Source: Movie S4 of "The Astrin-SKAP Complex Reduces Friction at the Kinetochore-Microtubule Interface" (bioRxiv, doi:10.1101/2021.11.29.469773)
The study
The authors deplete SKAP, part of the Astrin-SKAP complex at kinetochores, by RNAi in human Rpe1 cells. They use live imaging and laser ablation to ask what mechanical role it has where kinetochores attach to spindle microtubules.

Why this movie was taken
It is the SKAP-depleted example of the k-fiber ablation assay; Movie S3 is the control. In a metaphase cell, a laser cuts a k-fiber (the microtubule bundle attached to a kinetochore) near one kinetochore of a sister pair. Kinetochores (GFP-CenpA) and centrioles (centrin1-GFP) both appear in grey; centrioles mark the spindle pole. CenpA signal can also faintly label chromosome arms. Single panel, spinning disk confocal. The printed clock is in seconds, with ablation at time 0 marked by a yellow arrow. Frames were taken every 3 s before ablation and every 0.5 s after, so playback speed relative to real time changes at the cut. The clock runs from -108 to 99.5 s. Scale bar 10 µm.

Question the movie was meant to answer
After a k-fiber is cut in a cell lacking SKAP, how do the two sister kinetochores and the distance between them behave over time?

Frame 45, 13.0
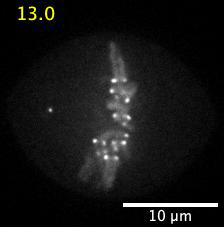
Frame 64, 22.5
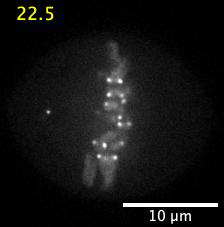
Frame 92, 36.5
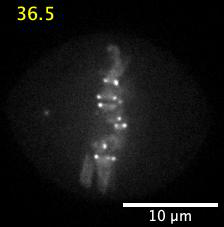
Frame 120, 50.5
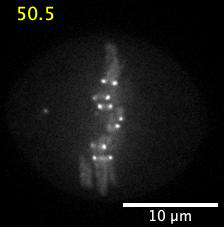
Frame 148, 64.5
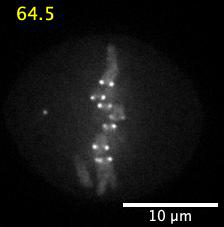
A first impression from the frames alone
The centromere overstretches to about 1.7 µm after the cut. Seen: spacing rises from about 1.4 to about 1.65–1.7 µm near 36 s, above this pair's pre-cut maximum of about 1.5 µm, with the cut-side sister leading and the far sister trailing. Both spots remain separate from a nearby dim kinetochore, so the value does not obviously come from mistaken identity. In the control movie described in the summary, spacing did not clearly exceed its pre-cut value. Inference: pull on the severed stub meets more resistance at the far attachment without SKAP, or the pull itself is stronger.

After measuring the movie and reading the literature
Sister kinetochores overstretch after fiber cut without SKAP
In the one SKAP-depleted cell filmed, cutting a chromosome's fiber first relaxes the sister kinetochores and then stretches them about 12% past their widest recorded pre-cut spacing as the cut-side sister runs ahead, a behaviour the source paper already plots and explains across about 20 cells, while uncut SKAP-depleted pairs can reach similar spacing.

The cause cannot be tested here: there is one SKAP-depleted cut and one control cut, one focal plane, and no label on microtubules or motors. What follows is a confirmed observation with a published explanation.

Cutting a k-fiber releases one sister kinetochore; motors then drag the cut stub poleward. How far the centromere stretches depends on how readily the other sister's attachment lets it follow.

In 1 of 1 SKAP-depleted cut, sister spacing averaged 1.25 µm before the cut with a maximum of 1.47, collapsed to 0.73, then rose in two steps to 1.34 and finally 1.63-1.65 µm at 31-37 s. All 31 frames from 28 to 43 s exceed the pre-cut maximum; noise is about 0.013 µm. Resampling at the pre-cut interval keeps the excess in 12 of 12 phases. A focus jump leaves the track continuous, and separating the far sister from a nearby spot changes the peak by about 0.01 µm. In 1 of 1 control cut, spacing peaked at 1.36 µm, below its 1.49 µm pre-cut value.

The cut-side sister leads in both steps (8.2 versus 1.3, then 4.9 versus 3.3 µm/min from the pole), and stretch relaxes when the far sister becomes the faster.

Three measurements go against a strong reading. The far sister at the main stretch is faster than the published average, so it is not stalled. The front sister is unusually fast, so pull may contribute in this cell. And 1 of 2 uncut pairs tracked in SKAP-depleted Movie S2 reached 1.60 µm with no cut; published uncut pair averages reach about 2.3 µm. The size of the stretch is therefore ordinary for SKAP-depleted cells; what the cut adds is its timing and the leading front sister.

Of the reader's two causes, the source's population data favour resistance at the far attachment: front speeds match, back speeds fall. This movie alone does not separate them. Softer centromeres are argued against by nocodazole, relaxation and speed data, though stretched MG132 pairs share the poor sister coordination.

The finding is not new. The paper states that slower back movement gives a persistent increase in spacing, and Figure S3 plots about 0.56 µm gained versus 0.22 µm in control. Figure 3F shows larger spacing at switching, with values above 1.65 µm. The nearest other paper opened, PMC5706958, explains the pull but not the spacing. Only the normalised ratio and two-step shape were not found in print, from one cell.

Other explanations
1. Stronger or faster pull on the stub (reader's second option): front speed here (4.9; 8.2 in a 4.5 s burst) is above the published mean of 3.2, and the burst is above all plotted front speeds. May explain much of this cell's excess, about 30%; as a general SKAP effect about 10%, because population front speeds match.
2. Ordinary SKAP-depleted fluctuation: uncut pair in S2 reached 1.60 µm; uncut pair averages reach about 2.3, pre-cut values about 1.9; an uncut pair in this same cell ranged from 0.88 to 1.45. The post-cut rise is tied to the collapse and front motion, but the 12% excess over a 108 s baseline could be within normal range: about 35%, not exclusive of the others.
3. Softer centromere: nocodazole spacing equal, relaxation relation similar; MG132-stretched pairs keep control-like speed whereas SKAP-depleted ones are slow (Fig S2C). But those pairs share the poor sister correlation (Fig S2D), so that feature does not discriminate. About 5%.
4. Focus/tilt: K-K continuous through the jump; tilt before the cut could hide a larger true spacing, 20%, not testable in one plane.
5. Wrong sister: excluded at the peak by the joint fit.
6. Drift: pole moved about 1 µm/min; a pair above drifted without stretching (K-K about 1.05). Drift cannot change K-K.

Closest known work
Nearest, opened: source preprint 10.1101/2021.11.29.469773, same assay, movie, effect and explanation; left over is only the per-pair normalised ratio and the two-step shape, n=1. PMC5706958 (opened by passages): NuMA needed for dynein transport of ablation-made minus-ends; same pull, no SKAP depletion, no sister-spacing result in the passages read. PMC5602300, PMC4843017, PMC7054225 (search openings only, not opened): Astrin-SKAP or Hec1 biochemistry/review, no SKAP k-fiber ablation in the openings. Long 2017, Elting 2014, Sikirzhytski 2014 are cited by the source for assay and pull; Long 2017 did not appear in a direct search; none opened.

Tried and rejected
A check tracker crashed; redone in a check. The neighbour track merged with the back sister after frame 70; replaced by a joint fit. An apparent 1.9 µm uncut pair at the plate bottom was rejected as mispaired (three spots). Uncut tracks P and Q are unreliable before about frames 74 and 56. Control frames 1-3 (overlapping spots) not used as baseline; control frames 19-21 have a dim front. S2 'low' pair collapses to one spot after about frame 49 and its identity before frame 15 is uncertain, so only frames 15-37 are trusted; they include 1.60 µm. Subsampling test passed. Figures 3 and S3 were viewed with the first tracking attempt, so measurement was not blind. 3D spacing, tubulin, dynein/NuMA tests cannot be run.

